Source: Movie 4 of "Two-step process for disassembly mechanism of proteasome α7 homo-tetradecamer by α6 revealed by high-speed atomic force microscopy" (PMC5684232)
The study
The authors use HS-AFM to image single molecules of purified human α7, which self-assembles into rings of seven subunits and double rings of fourteen, and examine how they interact with the α6 subunit. Both proteins are recombinant, made in E. coli; no cells are filmed.

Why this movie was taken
It shows a late time, about 20 min after α6 was added to the buffer (final 1 μM); a companion movie covers the time just after addition. The label calls the α7 objects heptamers (seven-subunit rings). The experiment used wild-type α7 adsorbed on APTES-treated mica, in buffer. There is no fluorescence: the image is a height map scanned by a tapping tip, in which brighter means taller and black is lowest. Single panel, opening with a title card over the image. Acquired at 10 frames per second (0.1 s per frame), played at x2; no clock. Scale bar 10 nm, on the title card.

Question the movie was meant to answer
At this time after α6 addition, does the height of individual α7 rings change from frame to frame, where on them, and for how long does any change last?

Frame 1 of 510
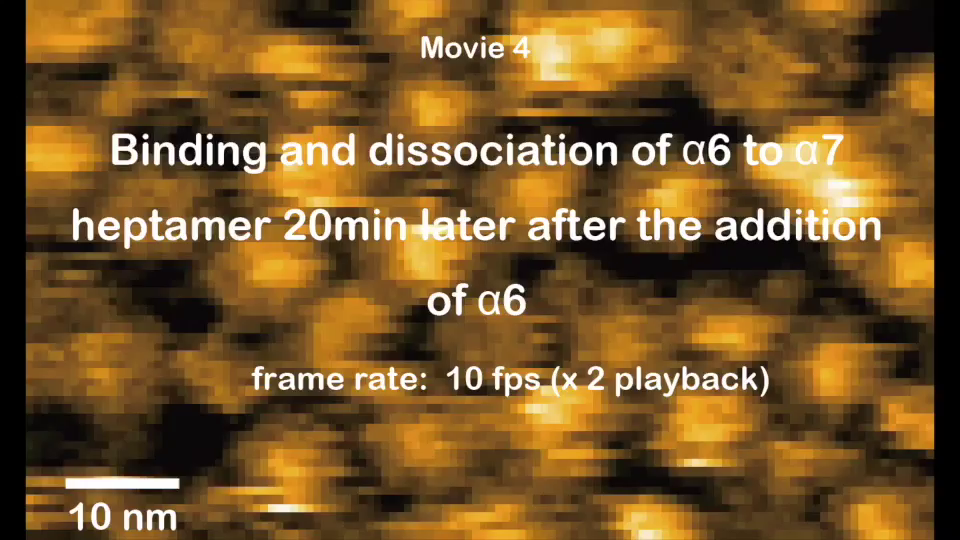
Human α7 is one of seven different α subunits that form the outer rings of the 20S proteasome, where the α ring gates substrate entry to the proteolytic chamber. In cells, chaperones help place each α subunit in its proper position. Alone, recombinant α7 closes into seven-membered rings, which pair face to face as fourteen-mers. Earlier biochemical work found that α6 breaks up this double ring and forms a complex with a single α7 ring. This experiment asks how α6 engages single rings about 20 min after its addition, and whether that contact is stable or reversible.

The α7 objects are now densely packed on the mica, with bare substrate in the gaps between them. They differ in height: some are low, mottled discs, probably rings without a partner, while others, including one beside the large central gap, rise to a peak near the middle. Such a peak could be α6 sitting over the central pore, but a tilted ring, a residual double ring or loosely adsorbed protein could look similar. Scan-line streaks suggest some material is mobile under the tip. One frame cannot show exchange; a ring that repeatedly gains and loses its peak while staying in place would support reversible α6 binding.

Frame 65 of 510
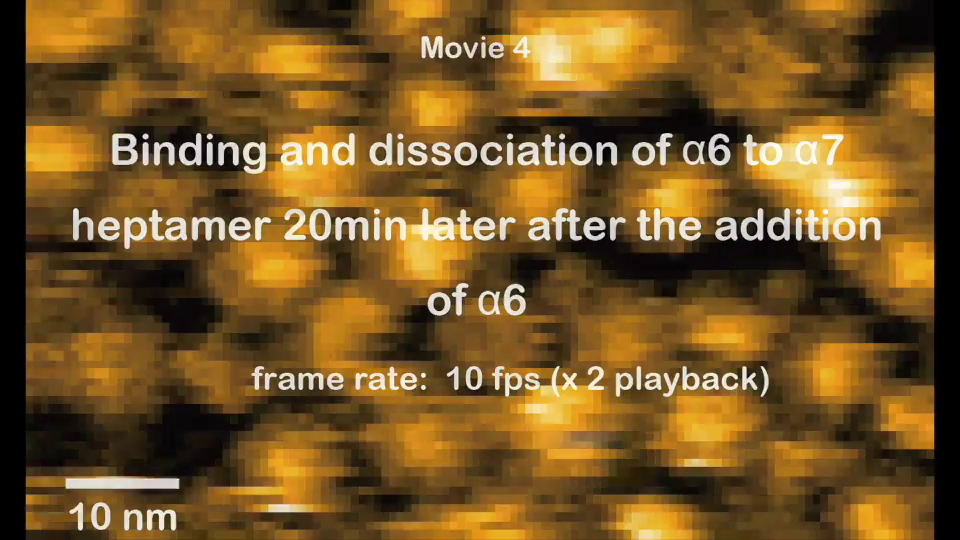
The α7 rings and any α6 on them show no interpretable change here, because the opening scan is held as a still behind the title. Every ring, peak and even every scan-line streak repeats exactly through most of the interval. Real successive scans of protein in buffer would differ at least in tip noise. The persistent peaks, including the one beside the central gap, therefore say nothing about how long α6 stays bound.

At the end, the title starts to fade and the still begins blending into another image, so the faint softening of height over some rings cannot be read as α6 arriving or leaving. Whether the peaks are α6 in exchange with solution remains open. The test begins once individual 0.1 s scans follow one another: reversible binding should make a peak come and go on a ring that itself stays put.

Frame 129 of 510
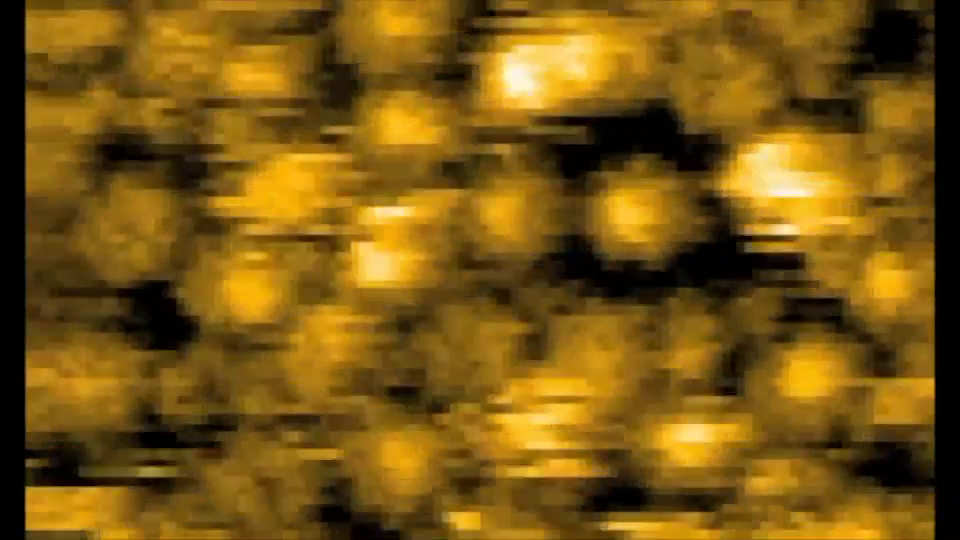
Most α7 rings hold their state as live scans replace the title, so lasting α6 exchange is not yet shown. The ring beside the large central gap keeps its central peak in every scan for about 3 s, which makes this a stable contact rather than a passing one. The ring on the gap's left flank stays a low, flat disc; its centre flickers slightly between scans without a lasting gain. A tall body does cross it for a single 0.1 s scan and leaves it unchanged, probably protein glancing past or dragged by the tip.

The rings above and to the left and to the lower right also keep their peaks, while the one farther left stays tall but streaky, as if its partner were loosely held. A smaller object just below the gap weakens in the last scan. It shows no clear ring, so its flicker is poor evidence for binding.

The field drifts slightly as a whole, so each site can be followed. A central peak suggests contact over the pore, but height alone does not identify α6. Reversible binding still needs a peak that disappears and leaves the ring behind.

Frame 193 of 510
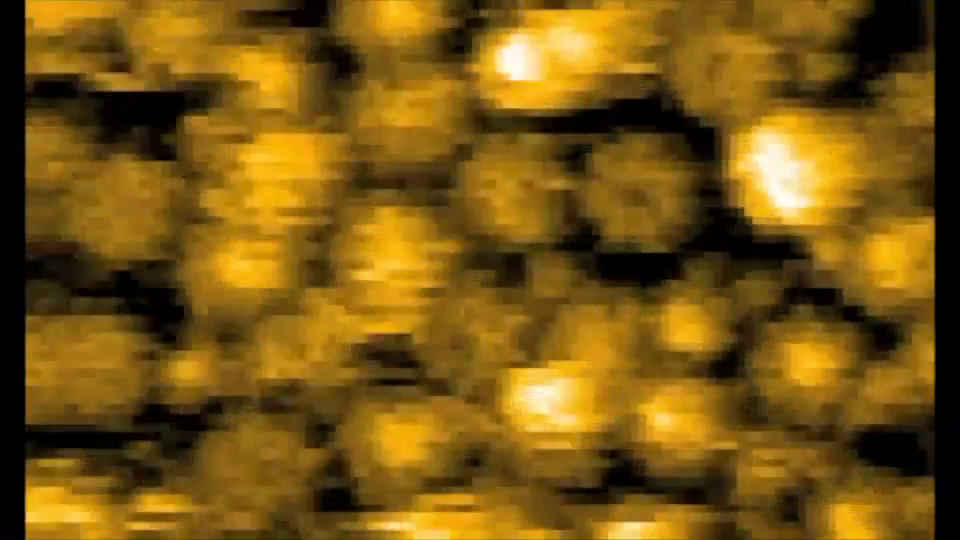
The ring in the large central gap has apparently released the α6 on its face, leaving the α7 heptamer intact. Its central peak persists through the first half of this interval, then goes from full height to nothing between two consecutive scans, so release takes about 0.1 s or less. The ring left behind keeps its place and outline, with a low, mottled rim around a central dip, probably the open pore. It stays open for the remaining 2 s, apart from one scan crossed by a streak. This suggests the peak was a separate body over the pore, and makes a tilted ring less likely.

The ring above and to the left of the flank gains a tall, streaky body for about 1 s, then ends lower than it began. A newcomer may have taken the resident partner with it, or the tip may have swept both away.

The ring on the gap's left flank does not change: it stays flat, with a centre clearly higher than the opened ring's. A low disc is therefore not always an empty one; something may sit in its pore, or its other face may be up. The ring to the lower right keeps its peak, so sites do not change together. The small object below the gap flickers, and the two tallest objects remain, probably something other than single rings.

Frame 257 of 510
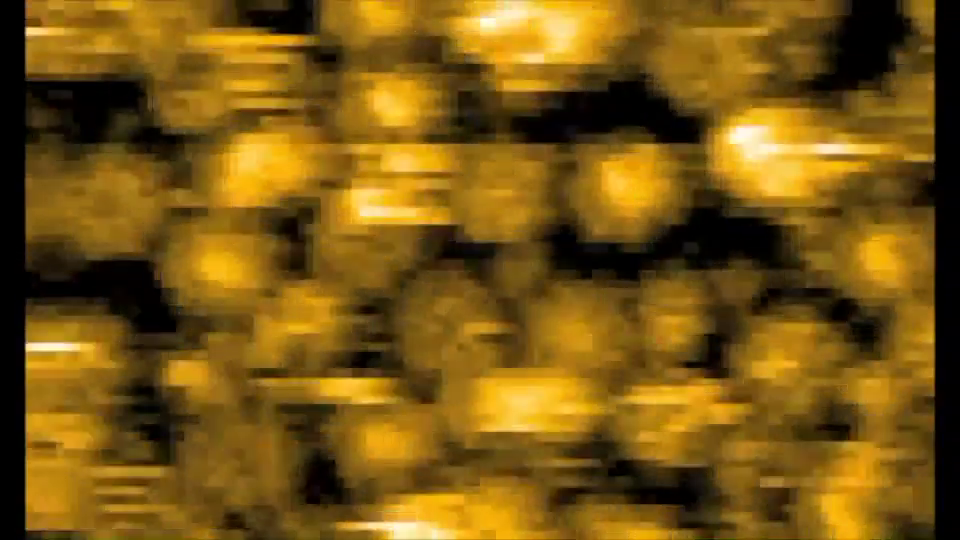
The α7 ring in the large central gap regains its central peak, so it has now lost and recovered a partner without moving, which is strong support for reversible binding, probably of α6. It stays a low ring with a dimpled centre through about two thirds of the interval, which makes its empty phase about 5 s in all. From one scan to the next a tall, streaky body then stands over that centre, and it settles into a steadier peak. The early streaks probably mean α6 was loosely held at first while the tip crossed it.

The ring to the lower right does the opposite: its long-lived peak falls to a flat, mottled face. That face stays higher than the open ring in the gap was, so the partner may have flattened or shifted rather than fully left. The ring on the gap's left flank stays low and flat, while the one above and to its left regains a peak near the end, after a tall body had covered it for just one scan. This lack of synchrony argues against a general change in tip or scan height and fits independent exchange with dissolved α6.

Farther left, an elongated tall body changes shape between scans and its neighbour streaks heavily, from protein that is loosely held or moved by the tip.

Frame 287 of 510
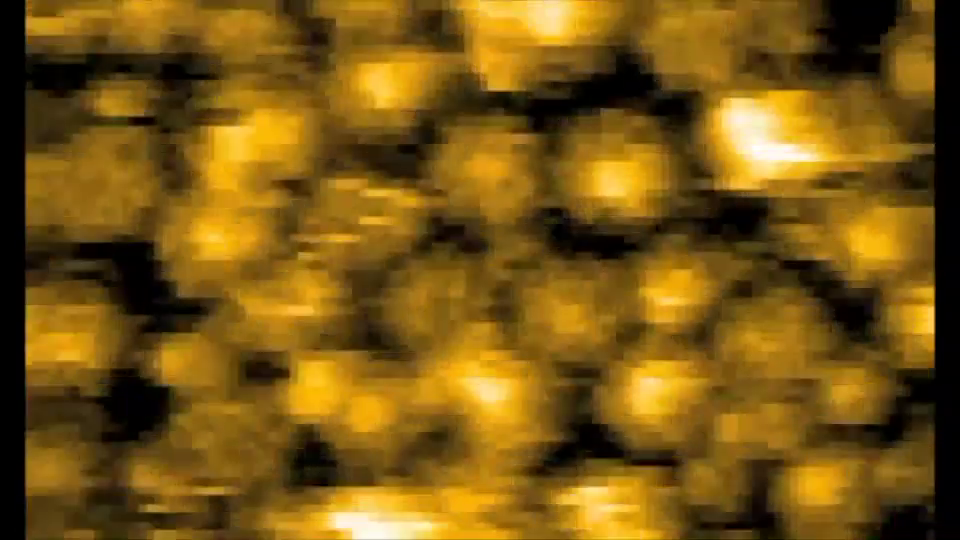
A ring to the left of the large central gap appears to lose a loosely held α6, and an intact α7 ring lies beneath the streaks that had covered it. The tall body first settles into a strong peak over the ring, then streaks again. Its height drops sharply between two consecutive scans, leaving a low disc with faint streaks for the last part of the interval. This body is probably α6 shifting on its binding face before release, although the tip may have pulled it off.

The ring in the gap keeps its regained partner in every scan, apart from one crossed by a scan streak, while the ring on its left flank stays low and flat. The ring to the lower right also keeps its flat face, and the one above and to the left of the flank keeps its peak. Farther below the gap, another ring stays tall but uneven almost throughout, with single streaked scans that recover in the next, so its partner is mobile rather than newly settled. Occupancy therefore ranges from loose and unstable to steady, although exchange faster than one scan could prolong a peak.

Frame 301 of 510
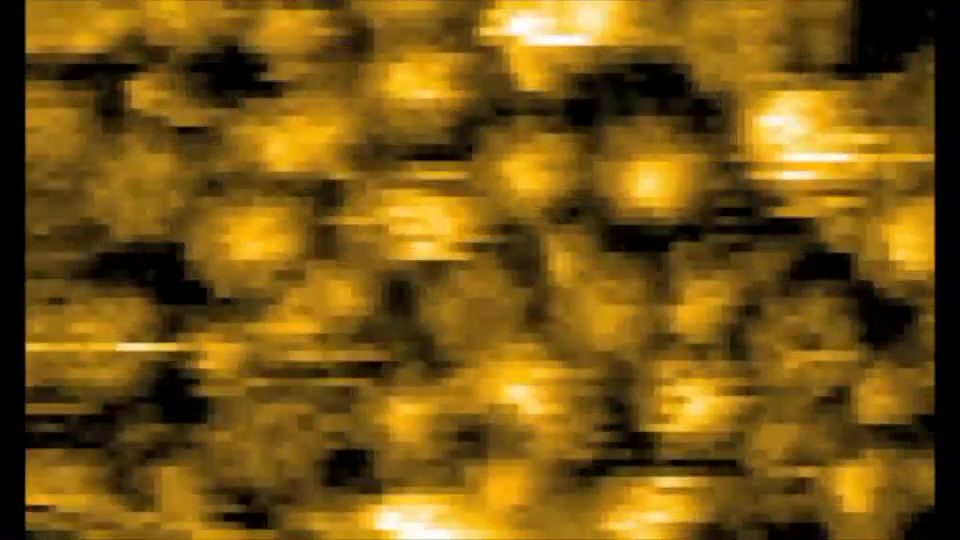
The α7 ring left of the large central gap, which had just lost its partner, now gains height again on the same site, so it probably rebinds α6 after about 1.5 s low. It first stays a low, mottled disc. A brief bright spot touches its edge and is gone by the next scan, perhaps a failed encounter or a molecule glancing past. Streaks then cross the ring, and by the end a tall, still streaky body covers its face. That body is not yet a steady peak, so α6 may be loosely held or moved by the tip. The low phase between shows the heptamer survives losing its partner.

At the same moment the ring to the lower right opens: its long flat, filled centre drops to a distinct pore in the last scan. Its earlier loss of height had therefore not emptied it, and only now is the pore clear. The ring on the gap's left flank, flat before, develops a clearer central peak from midway, while its neighbour in the gap keeps its partner in every scan.

Neighbouring sites thus still behave differently. Farther down on the left, one of two adjacent small, tall bodies is there for only one scan, probably loosely adsorbed protein passing over the surface.

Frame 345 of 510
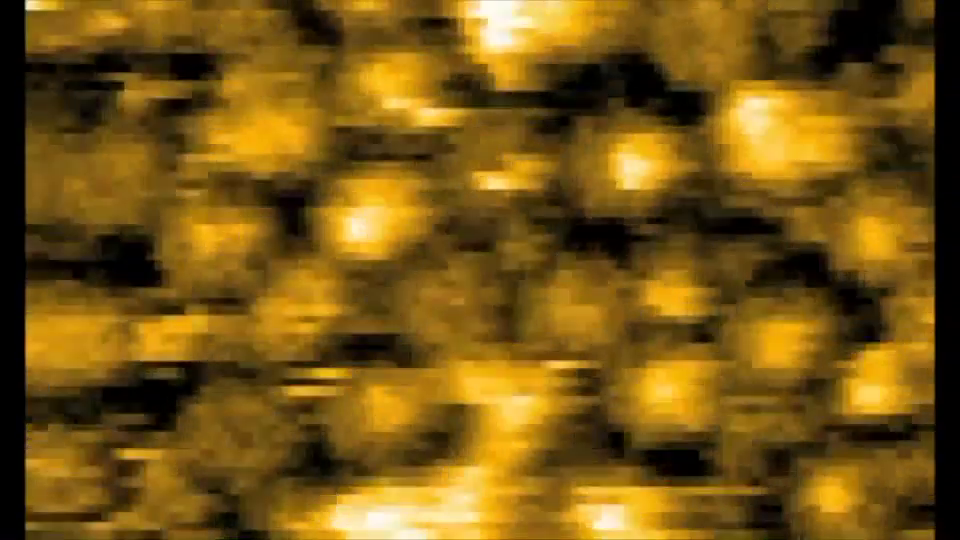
The ring to the lower right of the large central gap has probably rebound α6 on a heptamer that stays put. Its pore was open for a single scan; in the next, a peak fills the dimple and then persists in every scan, about 3 s so far. An empty phase this short means rebinding can follow release within a scan or two, so some apparently long occupancies could hide exchange.

The ring in the gap changes too. Its peak steps to a taller one between two consecutive scans early in the interval and holds there. Nearby low rings do not brighten, so this is not a change in scan height. α6 may have stood up or reoriented, or a second molecule may have landed on the first.

The ring left of the gap, covered last time by a streaky body, becomes a more compact, tall peak, consistent with α6 settling. The ring on the gap's left flank moves toward looser contact: its central peak turns taller, streaky and displaced toward one edge, and looks like a small patch in the last scan. α6 is probably shifting on the face, perhaps pushed by the tip.

The ring below and to the left of the gap stays low throughout. α6 therefore still occupies only some of the rings.

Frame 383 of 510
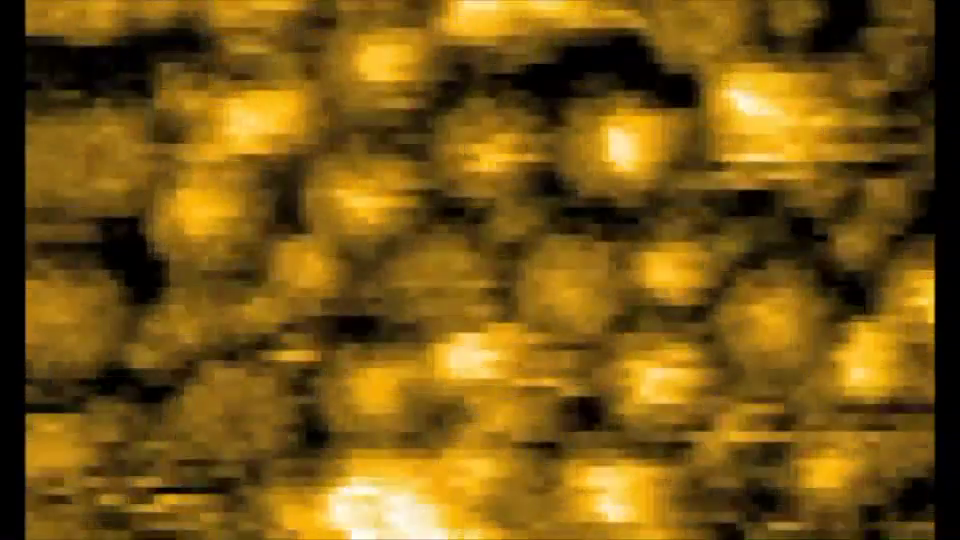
The α7 ring left of the large central gap has probably lost or rearranged part of what sat on it, while keeping its place. Its compact, tall peak persists at first, streaks for a few scans and is cut partway through, then settles within about half a second as a lower, smaller central peak that holds. The ring is never bared. The intermediate height could mean α6 in another orientation, or one of two stacked molecules leaving; height alone cannot decide.

The ring on the gap's left flank stays occupied but unsettled: streaky, off-centre height shifts over its face from scan to scan, as if α6 were held loosely or rocked by the tip. The ring in the gap keeps its taller peak in every scan, and the ring to the lower right keeps a steady central peak, so firm and loose contacts sit side by side under the same tip.

Near the right edge, a peaked object vanishes: one scan is cut partway across it, and the next shows bare mica. Only low, small material appears there later. The abrupt cut along a scan line points to the tip lifting or pushing the whole object off, rather than to α6 leaving a ring.

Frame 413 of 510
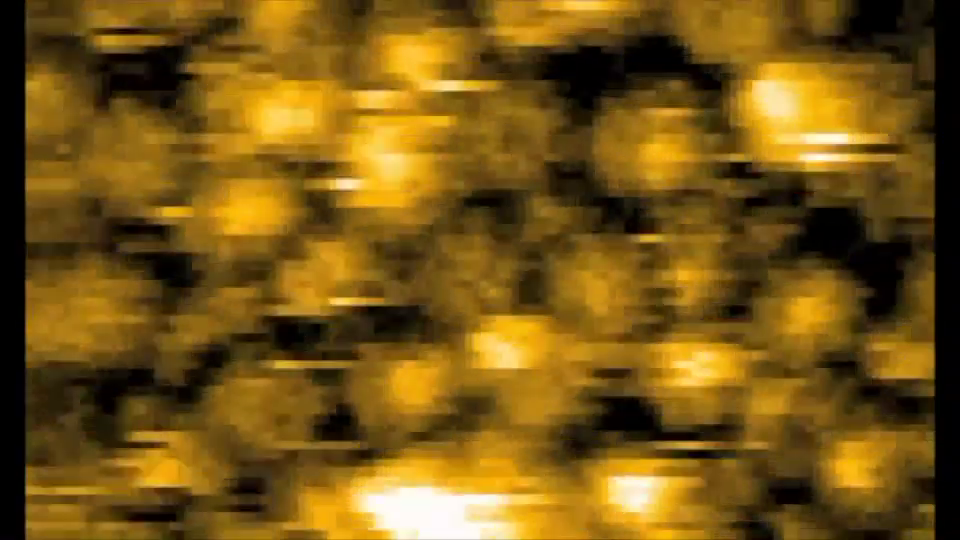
The α7 ring on the left flank of the large central gap goes through rapid probable α6 release and recapture. Streaks over its centre settle into a distinct peak for a few scans and become streaky again; then the pore stands open for a single scan, the peak returns for one more, and it is gone. The ring then stays low, with an open central dimple, to the end of the interval. This is the first clearly empty view of this ring, so its long flat phase earlier probably had something over the pore.

The ring in the gap loses height in the very scan in which its neighbour finally empties. Its tall peak drops at once to lower, off-centre patches, about the height it had before its partner stepped up. Its pore never opens, so part of the load probably left or α6 reoriented. The other rings followed do not change. Two neighbours lying along the same scan lines may have been disturbed by one pass of the tip, although coincidence is possible.

The ring farther left keeps its peak, then ends taller and streaked, perhaps as more protein lands or its partner shifts. The ring to the lower right holds steady, so the disturbance, if any, was local.

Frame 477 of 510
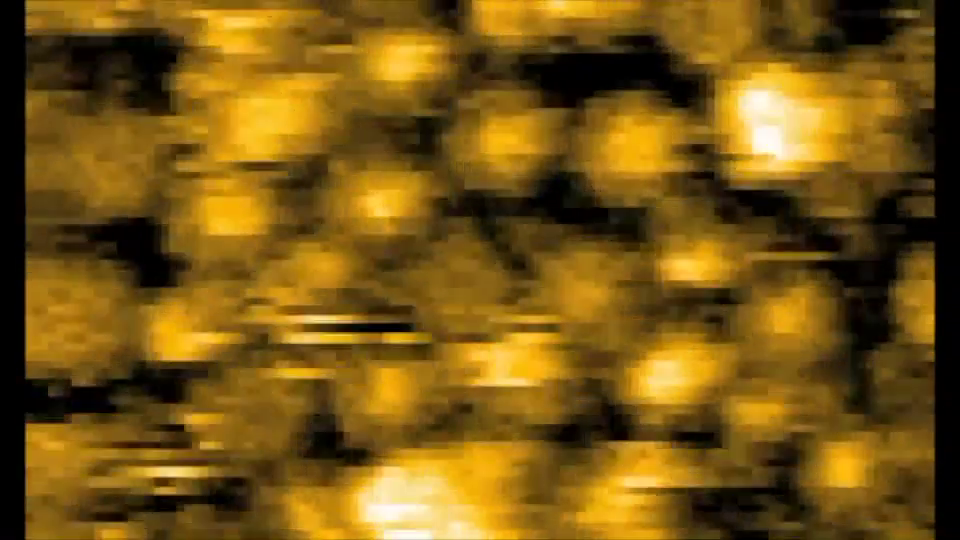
The α7 ring on the left flank of the large central gap has probably rebound α6, and this contact holds to the end of the interval. The ring starts low, with its dimple open; that empty phase lasts nearly 2 s. Streaky height covers it for one scan, then again for another later on, and each time the pore is open in the next, so these look like failed encounters or passing protein. A central peak then appears between two consecutive scans and persists in every later one, about 3 s.

The ring in the gap is never emptied. It carries off-centre, streaky height, which at one stage spreads over one edge, and gathers into a smoother central peak over the last third. Its partner probably passed from a loose or tilted contact to a settled position over the pore. The two rings settle about 2 s apart, so they need not reflect a shared change in scan height.

The ring farther left loses its extra, streaked height within about a second but keeps a compact central peak, so the additional material was probably a brief visitor, or α6 shifting. The small object below the gap grows taller and uneven, while the ring below and to the left of the gap stays low.

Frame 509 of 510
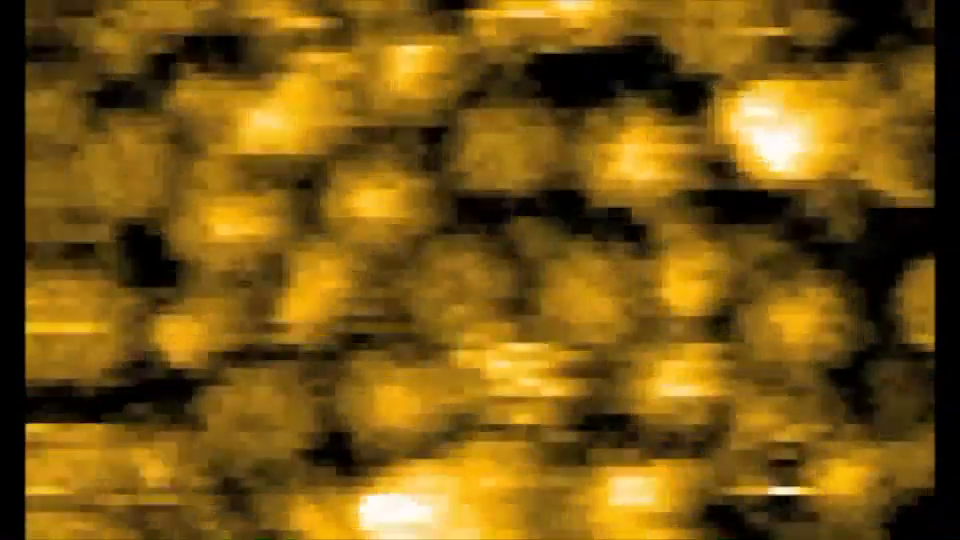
The α7 ring on the left flank of the large central gap releases or flattens its probable α6 again, after holding it for a little over 3 s. Its central peak fades over a few scans early in the interval rather than in a single step, and the heptamer stays a low, mottled disc in every later scan. Its centre is not the clear dimple seen when the pore stood open, so some material may remain. The ring in the gap keeps its partner throughout, although its peak becomes streaky at the end, perhaps from α6 shifting or tip contact. The ring farther left and the one to the lower right also keep their peaks.

Farther below the gap, one ring's peak grows taller and then turns uneven and streaked without being lost, while its left neighbour alternates between compact height and streaks, probably from loosely held protein.

Across the movie, central height comes and goes on several rings that stay in place, mostly without their neighbours changing. Some visits last one scan and some peaks never leave. That best fits reversible α6 docking near the pore. Height cannot prove the molecule is α6, and the tip may shorten some visits.

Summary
Purified α7 closes into seven-subunit rings, and dissolved α6 probably docks over their pores and leaves again. A title over a held scan fades into live scans by about frame 90, so the opening carries no kinetics. About 28 s of live scanning follow. The file repeats one scan in every three frames, so 1.5 frames are one 0.1 s scan.

The ring in the large central gap holds a peak for at least 5 s, loses it within one scan (frames 161–162), shows an open pore for 4.9 s, and regains a peak at 236. It steps taller at 308 and falls back at 402, but never empties again. Its left-flank neighbour is a low, flat disc to about 290, then peaked or streaky. It is open for one scan at 399 and again, apart from brief visits, at 402–429, peaked for 3.3 s from 431, and low from 482. The ring to the lower right flattens at 224, opens for one scan at 300–301, then stays peaked. Heptamers survive each loss.

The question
Yes: the height of individual α7 rings changes, mainly over the pore, with some off-centre or streaked phases. Frames 161, 162 and 236 show it best for the gap ring; 399, 401, 404, 431 and 482 for its neighbour; 218, 240, 301 and 302 for the lower-right ring.

Changes last from a single 0.1 s scan to several seconds. Two rings to the left and lower left keep a peak throughout, for more than 28 s. These are not exact dwell times: exchange faster than a scan is hidden and many phases are cut by the movie's ends. Height does not identify α6.

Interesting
1. Height has more than two levels. The gap ring has open, peaked and taller states, and several low discs are flat rather than dimpled. Earlier native mass spectrometry and ultracentrifugation found one α6 per seven α7, with its position uncertain (PMC4677347). The taller state may therefore be α6 reoriented, or a second, weakly held molecule. Sure of the levels, unsure of the cause; calibrated heights would help.

2. Some losses may be tip-driven. At 402 the gap ring drops in the same scan as its neighbour on the same lines, while the other rings followed do not; at 368 a whole object is cut off partway through a scan. A high-speed AFM tip can break even streptavidin–biotin (PMC7496922). Other losses hit one ring alone. Varying tapping force would separate these.

3. The ring below and to the left of the gap stays low throughout. It may expose a non-binding face, or hold α6 underneath. This is a guess; rings anchored by a tag on a known face would test it.

4. Just after α6 addition, in the companion movie, most rings are low and many show open pores; here many more are tall. That fits α6 building up, although display scales may differ. Dense α6-free rings scanned at the same rate, and an α6 titration, remain the needed controls.

